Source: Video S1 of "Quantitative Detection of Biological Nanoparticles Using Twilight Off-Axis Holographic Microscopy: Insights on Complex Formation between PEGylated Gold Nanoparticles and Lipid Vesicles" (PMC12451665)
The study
The authors coat gold nanoparticles (about 25 nm radius) with PEG carrying a few biotins (about 5 per particle), add streptavidin, and test how the preparation affects binding to biotin-bearing vesicles and surfaces. There are no cells.

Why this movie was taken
It belongs to a set of six comparing PEG lengths and streptavidin doses. From file order this is the 5 kDa PEG / 5 kDa biotin-PEG particle prepared at the low streptavidin:biotin ratio (10:1); no label in the frames confirms this. A plug of particles (about 10^9 per mL) is flowed at 10 µl/min over a silica waveguide chip coated with PLL-g-PEG containing 10% biotinylated polymer, followed by buffer. Label-free waveguide scattering microscopy, single greyscale panel: bright spots are light scattered at the surface. Recorded at 0.5 frames/s for 300 frames (about 10 min); the file contains repeated frames. Analysed field 220 × 220 µm; no scale bar or clock.

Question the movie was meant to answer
How do the particles behave at the biotinylated surface, and how often does one bind?

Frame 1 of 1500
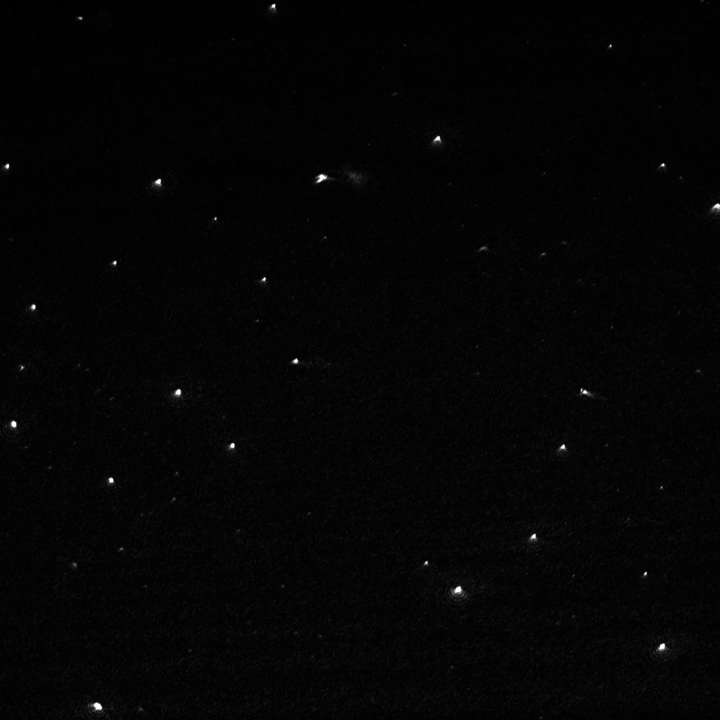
Each gold particle wears a PEG brush with about five biotins, to which streptavidin has been added. Streptavidin has four biotin pockets, so one that holds a particle biotin can use a free pocket to grip a biotin on the chip's PLL-g-PEG layer. That bond is practically irreversible over ten minutes, whereas PEG alone should resist sticking. A stable link therefore requires a particle to drift in from the flow, press its streptavidin through two hydrated polymer layers and meet an accessible biotin. Pockets already filled by the particle's own biotins, biotins buried in the brush, or surface biotins taken by free streptavidin would all make capture rarer. The guided light's evanescent field illuminates only a thin layer above the silica, so a particle should scatter only near the surface, and the movie can separate brief visits from lasting capture.

At the start the surface is sparsely occupied: roughly two dozen distinct scatterers and many fainter ones are spread over the field. The compact spots could be particles already held, but also residues or chip defects, and some of the brightest may be clusters, since scattering rises steeply with size. A few are smeared or tailed, which might reflect motion or irregular debris. One frame cannot show which are bound; persistence and new arrivals will.

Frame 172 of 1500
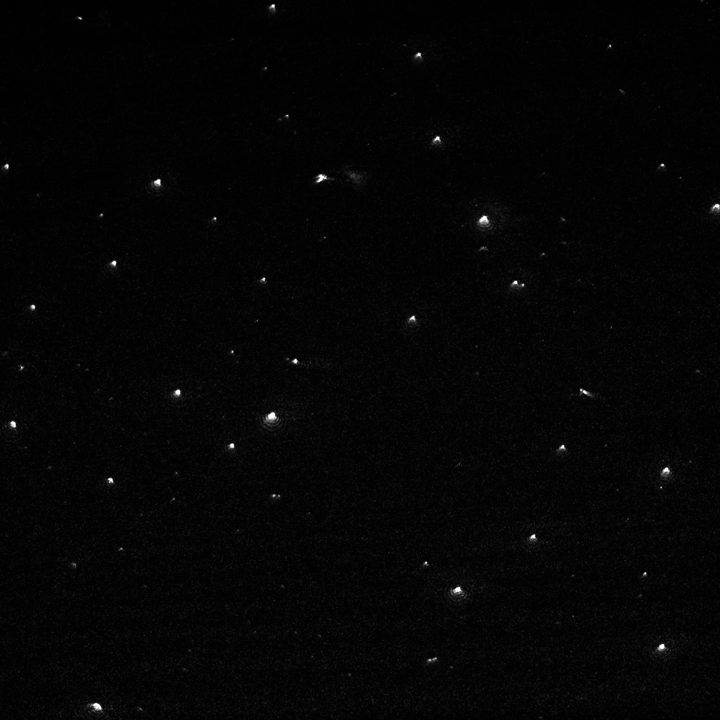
The particle plug has probably just reached this stretch of chip. For the first 45 seconds or so the surface barely changes; then one bright scatterer lands, holds still for three recorded images (about six seconds) and leaves, perhaps a lone particle ahead of the plug. From about 64 seconds arrivals multiply: two bright scatterers land first and by the current frame some six bright ones and several fainter ones are spread over the field. Such a sudden, scattered onset fits gold particles carried in by the flow and diffusing into the evanescent layer, rather than a slow change in the coating.

The original scatterers keep their positions throughout, so they are a fixed background present before the plug: residues, chip defects or earlier-held particles. The smeared ones stay put too, so they are irregular deposits, not moving particles as I allowed earlier.

The newcomers differ widely in brightness, probably through different distances from the surface, though the brightest could be small clusters cross-linked by streptavidin. The first two have already stayed in place for about four seconds, so they are held at least loosely; the others appear only now. Only longer persistence would suggest a streptavidin–biotin bridge.

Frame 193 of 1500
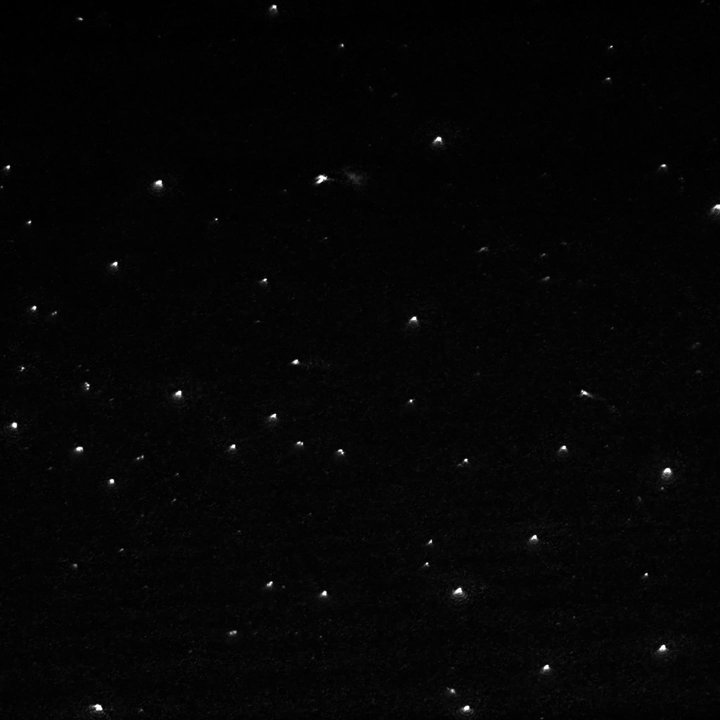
The particles now exchange rapidly with the surface, and most contacts are brief. Over about eight seconds, new scatterers keep appearing across the field, but most are gone by the next recorded image, two seconds later. The current frame has a dozen or more at fresh positions.

A freely diffusing particle of this size should cross the evanescent layer in well under a second and wander micrometres between images. One-image visits therefore fit simple passage. Scatterers that stay in place over several images must be held, at least loosely.

Of the two brightest newcomers, one dims and then disappears, so it never formed a lasting streptavidin–biotin bridge; weak contact with the polymer layer is a likelier hold. The other stays but abruptly dims, perhaps because a cluster lost a member or the particle rose within its tether. It and a few fainter arrivals that have lasted several seconds are the capture candidates, but this is too short to call them bound.

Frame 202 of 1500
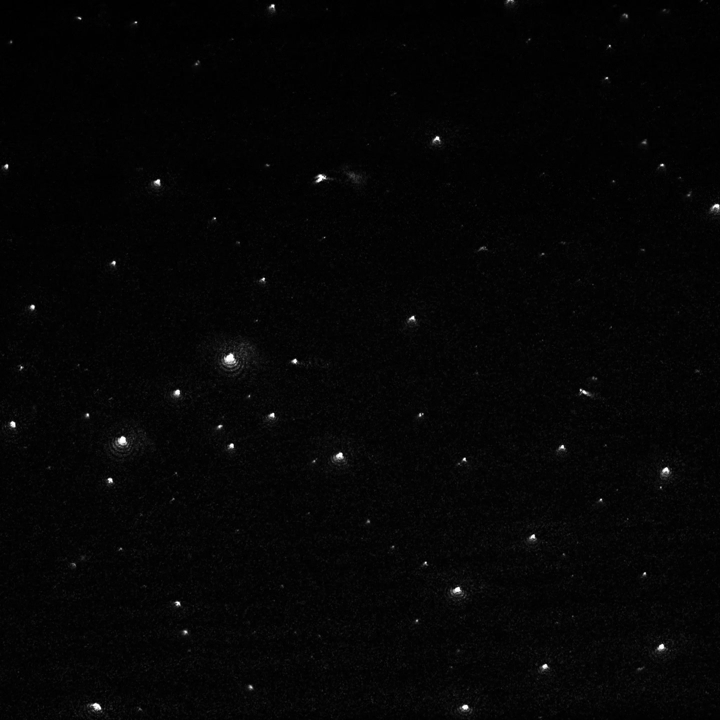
The particles keep turning over at the surface, but a small set is beginning to stay. Over about four seconds (two new recorded images), most of the small fresh scatterers of the previous frame vanish, another set replaces them, and most of that set is gone in turn. At least six newcomers do not leave: four landed between about 6 and 16 seconds ago, and two appeared in the previous frame and have stayed for about four seconds. Such pinning needs some hold, though it is far too short to tell a streptavidin–biotin bridge from weak contact with the polymer layer. Several visitors look doubled or streaked, probably because they moved during the exposure, as untethered particles would.

One faint visitor seems to last into the current image but sits about 1.5 µm away. A short PEG–streptavidin tether could not allow that, so it is either a mobile particle or a second one arriving nearby by chance.

In the current image, three arrivals far outshine the rest, two strongly enough to show diffraction rings. Scattering rises roughly with the square of particle number in a small cluster, so these are probably aggregates, perhaps cross-linked by streptavidin; dust or unusually close approach is possible. Seen once, they cannot yet count as bound.

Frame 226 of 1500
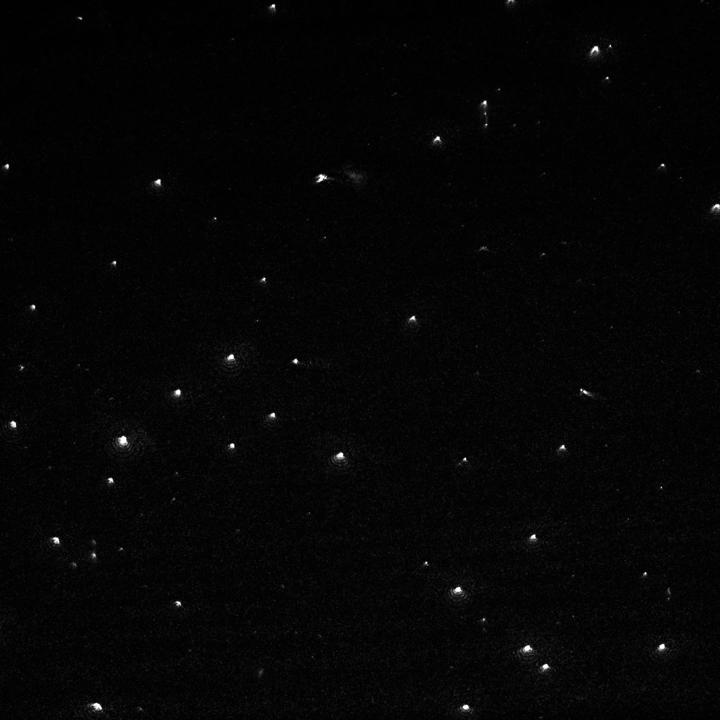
A few arrivals now stay at the surface, so lasting capture looks possible, although most visits remain brief. Over about ten seconds, most of the small visitors in the previous frame disappear by the next recorded image, while at least one keeps its place. The two ring-bearing scatterers hold their positions throughout, which drifting aggregates could not do, and so does the third bright arrival. Holding is not yet permanence: a bright particle that landed with the plug front leaves abruptly after about 18 seconds, and another near the field edge stays for about six seconds and goes, so both were only loosely held.

Three more bright particles arrive one after another and stay put, for about eight seconds in the longest case. They are capture candidates, but weak PEG contact could also last that long.

One ring-bearing scatterer briefly gains a side lobe, then dims sharply in place. A cluster partner may have touched down and left, or the cluster may have tilted away from the surface.

Some visitors appear as short dotted lines, several along the same axis and up to about 7 µm long. They are probably untethered particles swept along by flow, bobbing in and out of the evanescent layer.

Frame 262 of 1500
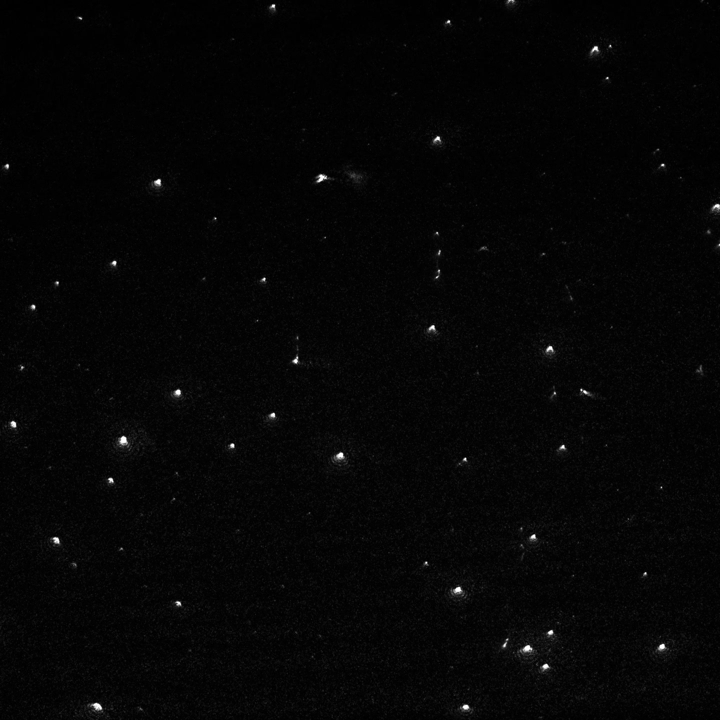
Bright particles that looked like capture candidates are now letting go, so several seconds of immobility does not prove a streptavidin–biotin bridge. Over about 14 seconds, one ring-bearing scatterer dims in place and then disappears, and a second bright one vanishes abruptly at about the same time. A cluster held by a few weak contacts with the PEG layer would probably behave this way; a biotin bond should not break so soon, although a loosely anchored surface polymer could also come away. A similarly bright particle later lands about 7 µm from the second site. It could be the same particle landing again, but after several seconds of flow a new arrival is likelier.

Meanwhile three newcomers settle and hold still for roughly 7–10 seconds, and a fourth has just arrived, so slow turnover continues alongside possible capture. Most visitors still last one image. One leaves a dotted track about 12 µm long on the same axis as before, supporting flow-driven skimming without attachment.

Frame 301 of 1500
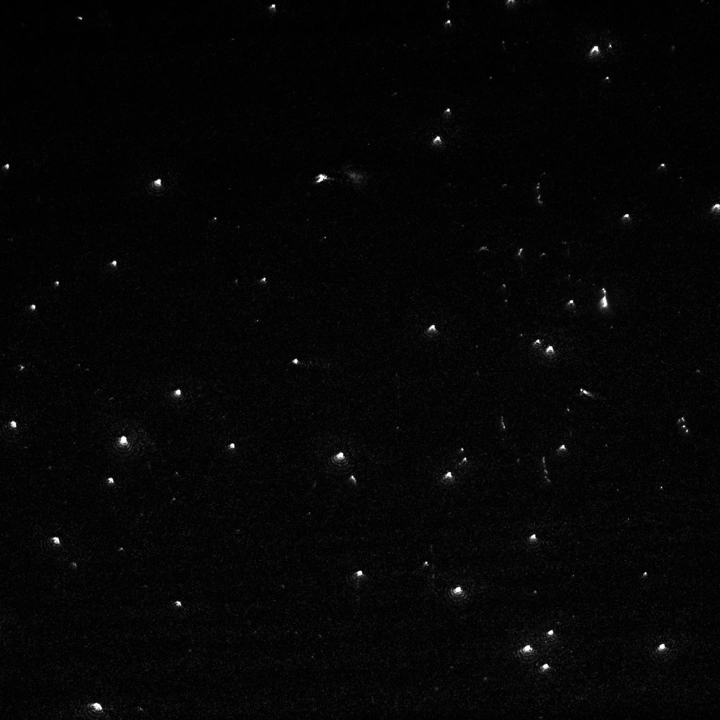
The particles reach the surface more often from about the middle of this roughly 16-second interval, yet few of them stay. One half of the field, split along the flow axis, receives about three quarters of the brief visits in image after image, and nearly nine tenths in the current one, so the crowding is not chance. The plug is probably denser on that side of the stream. Many visitors are dotted tracks along the usual axis, several of them side by side, as expected for untethered particles carried in flow. Their fairly even beads could also come from several exposures combined per image, rather than bobbing alone.

Release continues and includes an early arrival: one of the first bright particles, steady for over half a minute and held for about 46 seconds in all, vanishes between images. A bright particle near the field edge leaves after about 32 seconds, and another after about eight. Meanwhile one newcomer has held its place for about 12 seconds, another for about eight, two for about four and two more for two images. Such pinning requires a real hold, but it overlaps the dwell times of particles that left, so it cannot yet separate streptavidin–biotin bridges from weak PEG contact. A very bright, elongated arrival in the current frame is probably a moving cluster.

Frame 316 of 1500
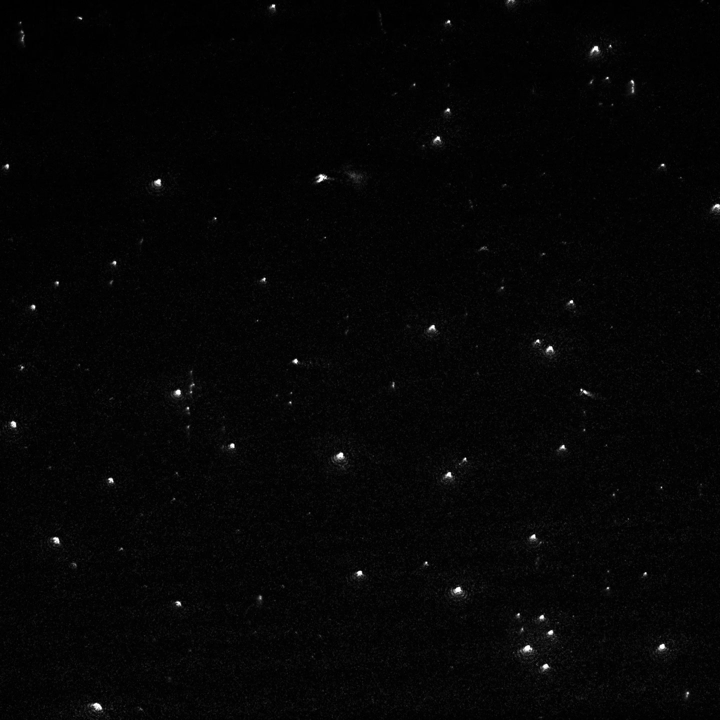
The surface is still releasing particles, including firmly held ones. In about six seconds two stationary scatterers leave, a ring-bearing one and a mid-bright one, both gone only in the last image. They vanish without dimming first, so their final hold probably failed all at once. The ring-bearing one is the survivor of the early pair and stayed for about 46 seconds; the other stayed for about 18. Long dwell can therefore come from a hold that is not permanent, perhaps several weak PEG contacts; a biotin link to a loosely anchored polymer remains possible.

The very bright elongated arrival is gone by the next image, supporting a moving cluster, and a second one passes just as briefly. Dotted tracks keep appearing along the flow axis. The crowding in one half of the field persists in the first new image, with about four fifths of the visits, and then evens out, so the uneven supply seems to have spread across the stream. Several compact newcomers have just landed, three of them close together beside three particles already held there for about 30 to 50 seconds; only the newcomers' persistence would show capture.

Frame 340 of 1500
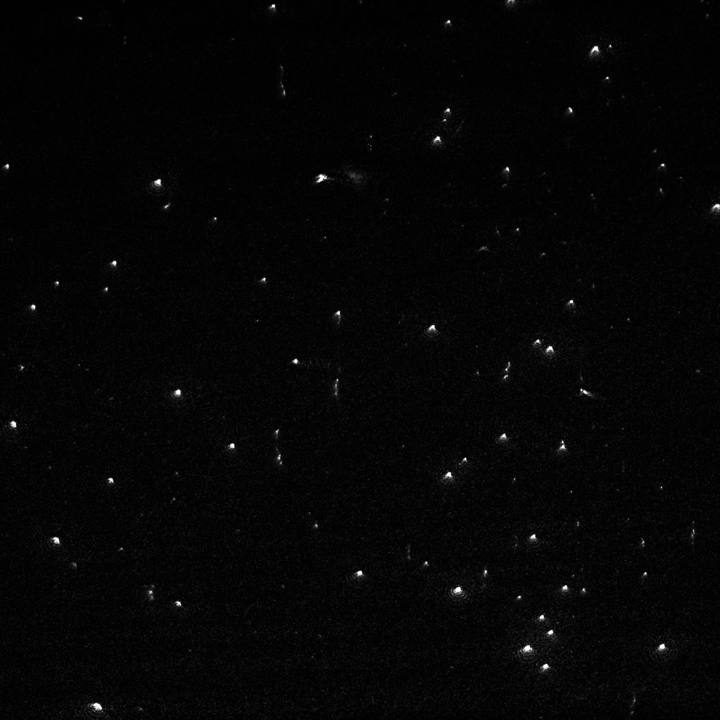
Capture and release run side by side. Of the three close newcomers in the last frame, two are gone by the next image and one holds through these roughly ten seconds. With three neighbours that landed there earlier, about 40 to 60 seconds ago, it makes a tight group of four, so the polymer layer keeps some contacts and loses others within a few micrometres. Another newcomer settles about 10 µm away and holds for about six seconds. The two new ones are capture candidates, but their dwell times still overlap those of particles that later left.

A strong ring-bearing scatterer near the middle stays steady, then disappears in the last new image without dimming first, after about 54 seconds. That again points to abrupt failure of its last hold, probably a cluster detaching. Another bright arrival dims by about a third within two seconds but stays put, perhaps by tilting, rising on its tether or losing a member.

Most other visitors still last one image. Several leave beaded tracks up to about 10 µm along the flow axis, and one bright track has three nearly even beads, favouring combined exposures of a moving particle over random bobbing.

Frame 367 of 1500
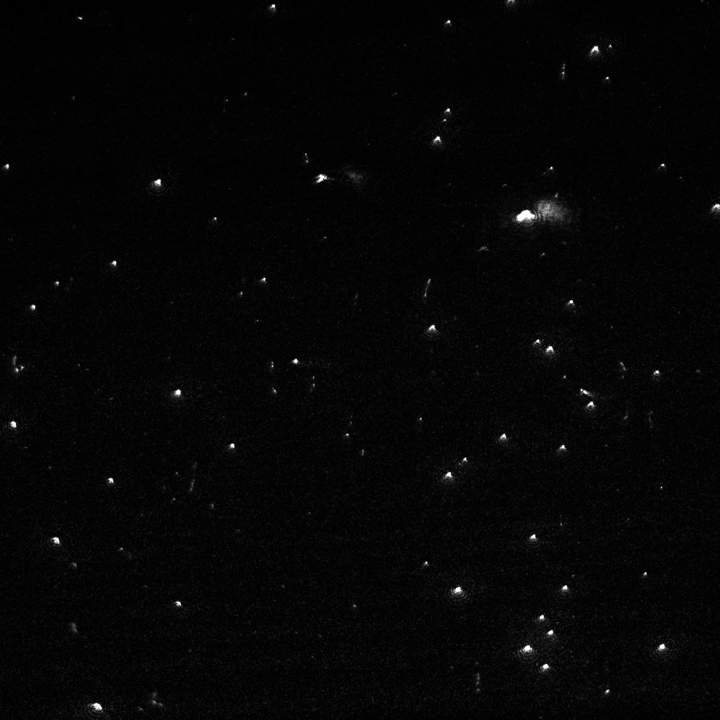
The surface is still gaining and losing particles, but the tight group is holding: all four bright members stay put through these eleven or so seconds. The newest has dwelt for about 20 seconds and the three older ones for about 50 to 70, two of them already longer than any arrival I have seen leave. That strengthens them as streptavidin–biotin candidates without proving it. Three newcomers also settle: a faint one holds for about eight seconds, a brighter one beside an elongated fixed deposit for about six, and a third for about four. Meanwhile a bright stationary scatterer, held for over half a minute, lasts until the last image and is then gone without dimming first, again suggesting that its last hold failed all at once. Most others pass as beaded tracks along the flow axis.

In the current image an object far brighter than any single particle should be arrives, with a broad haze beside it. It is probably a large aggregate, dust or a bubble; a fixed deposit shows a similar haze, so the haze may be optical. Seen once, it says nothing yet about binding.

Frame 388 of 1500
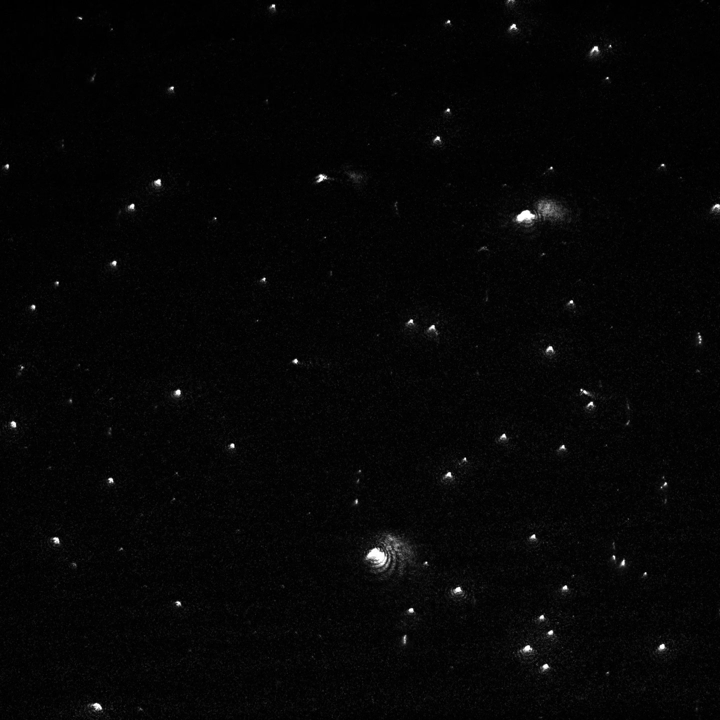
The chip surface is keeping more than it loses in this stretch, though the binding remains unproven. The tight group of four still holds, its newest member for nearly 30 seconds and the others for about one minute or more. One bright newcomer stays put for about six seconds, as do two faint ones; another bright one has stayed for about four and a third for about two, and two more have just landed. Losses are few: a small bright particle leaves early, and a fainter one beside a mid-field held particle disappears abruptly about halfway through. Slow accumulation with occasional release fits a mix of firm and weak contacts.

The very bright object that arrived last time has not moved for about eight seconds, so it is lodged, not drifting. A second, ringed one has just landed elsewhere. Both carry haze on the same side, as does a fixed deposit, which supports an optical origin. They are probably large aggregates or dust; their adhesion says little about how single particles bind.

One beaded visitor skims close by a held particle, which remains afterwards, so passing traffic does not necessarily dislodge a contact.

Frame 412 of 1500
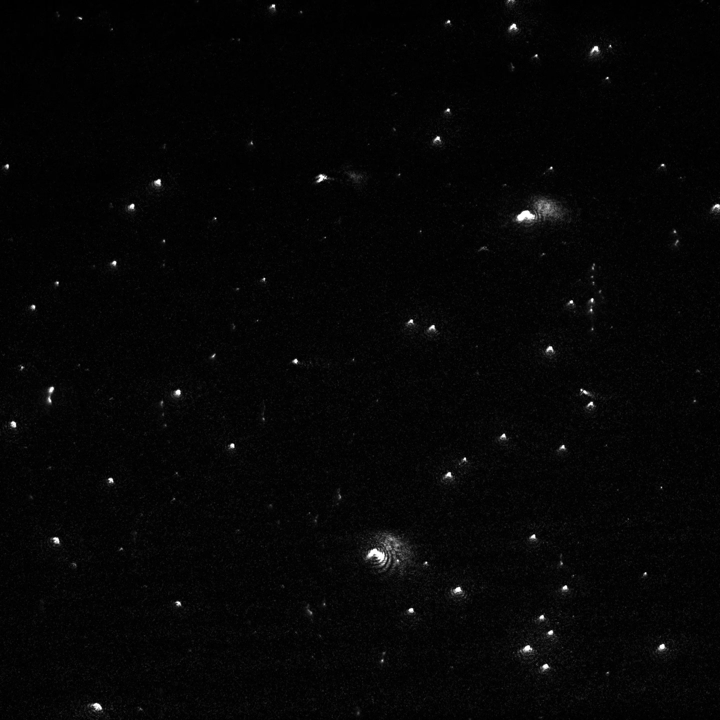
The particles keep meeting the surface, but over these ten or so seconds almost no new ones become held, so delivery alone is not limiting capture. Probably few contacts align an open streptavidin pocket with a reachable surface biotin, or many of the particles carry no streptavidin at all. Three bright, doubled or elongated visitors appear one after another at separate places, each for a single image. The second passes right beside a held particle, which stays. At most one faint newcomer keeps its position, and only through the last two images. The two particles that had just landed last time, by contrast, have stayed throughout.

Losses are also rare: one compact scatterer stays for the first new image and is gone by the next. The tight group of four remains intact, its newest member for nearly 40 seconds and the others for about 70 to 90, longer than any arrival I have seen leave. The slow accumulation I described last time has stalled.

Both very bright objects remain lodged. The ringed one's fringes shift and its signal declines while it stays in place, perhaps from slight rocking or tilting. A beaded track almost 20 µm long, possibly two particles in line, again fits unattached flow.

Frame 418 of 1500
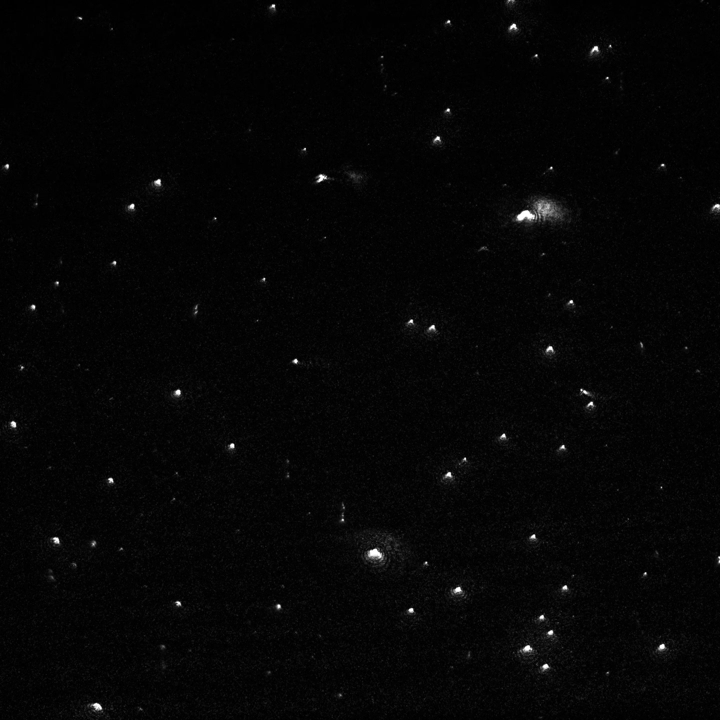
The particles keep skimming past without loosening those already held. Only one new image is recorded here, about two seconds on, and the tight group of four and the other clearly held scatterers all stay. The bright doublet and the long beaded track are gone, and new beaded tracks appear elsewhere along the same axis, as expected for unattached particles replaced by flow.

The ringed, lodged object weakens sharply without moving: its one-sided haze largely fades and its fringes become more concentric. Because the other very bright object is unchanged, a general drop in illumination is unlikely. The object has probably shed a piece or tilted partly out of the evanescent layer while keeping a hold, which is a larger change than the slight rocking I suggested last time. The haze fading with its source fits an optical origin.

A few compact newcomers have landed, one in a previously empty area and one at the field edge. Seen once, they could be visitors or captures.

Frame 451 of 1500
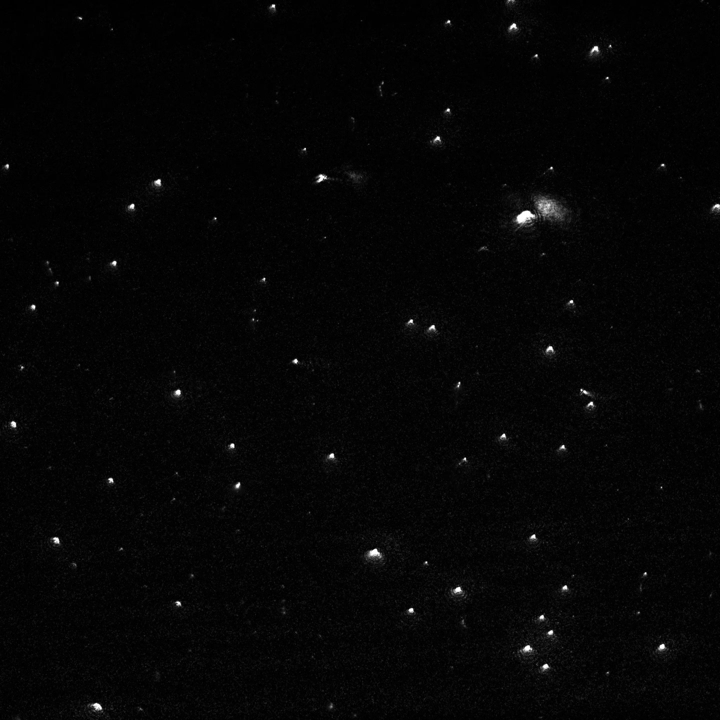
The surface gains one lasting contact and loses one over these roughly 13 seconds, so net capture stays close to zero. A compact particle lands mid-field by the first new image and keeps its place for about 12 seconds, making it a capture candidate; a small one that landed last time in an empty area also stays. A brighter, long-held one lasts until the last image and is then gone without dimming first, after more than a minute, while its faint neighbour stays. Its last contact probably failed all at once; the neighbour's persistence argues against a local failure of the coating. The tight group of four has now held for almost 55 seconds in its newest member and about 85 to 105 in the others. The older members have outlasted every arrival I have seen leave, which favours streptavidin–biotin links without proving them.

The edge newcomer seen last time left immediately, so it was only a visitor. The ringed lodged object loses most of its remaining haze and fringes in place, consistent with further shedding or tilting. The other very bright object changes its fringe pattern too, perhaps by rocking. Beaded tracks continue along the flow axis, and a bright new arrival has been seen only once.

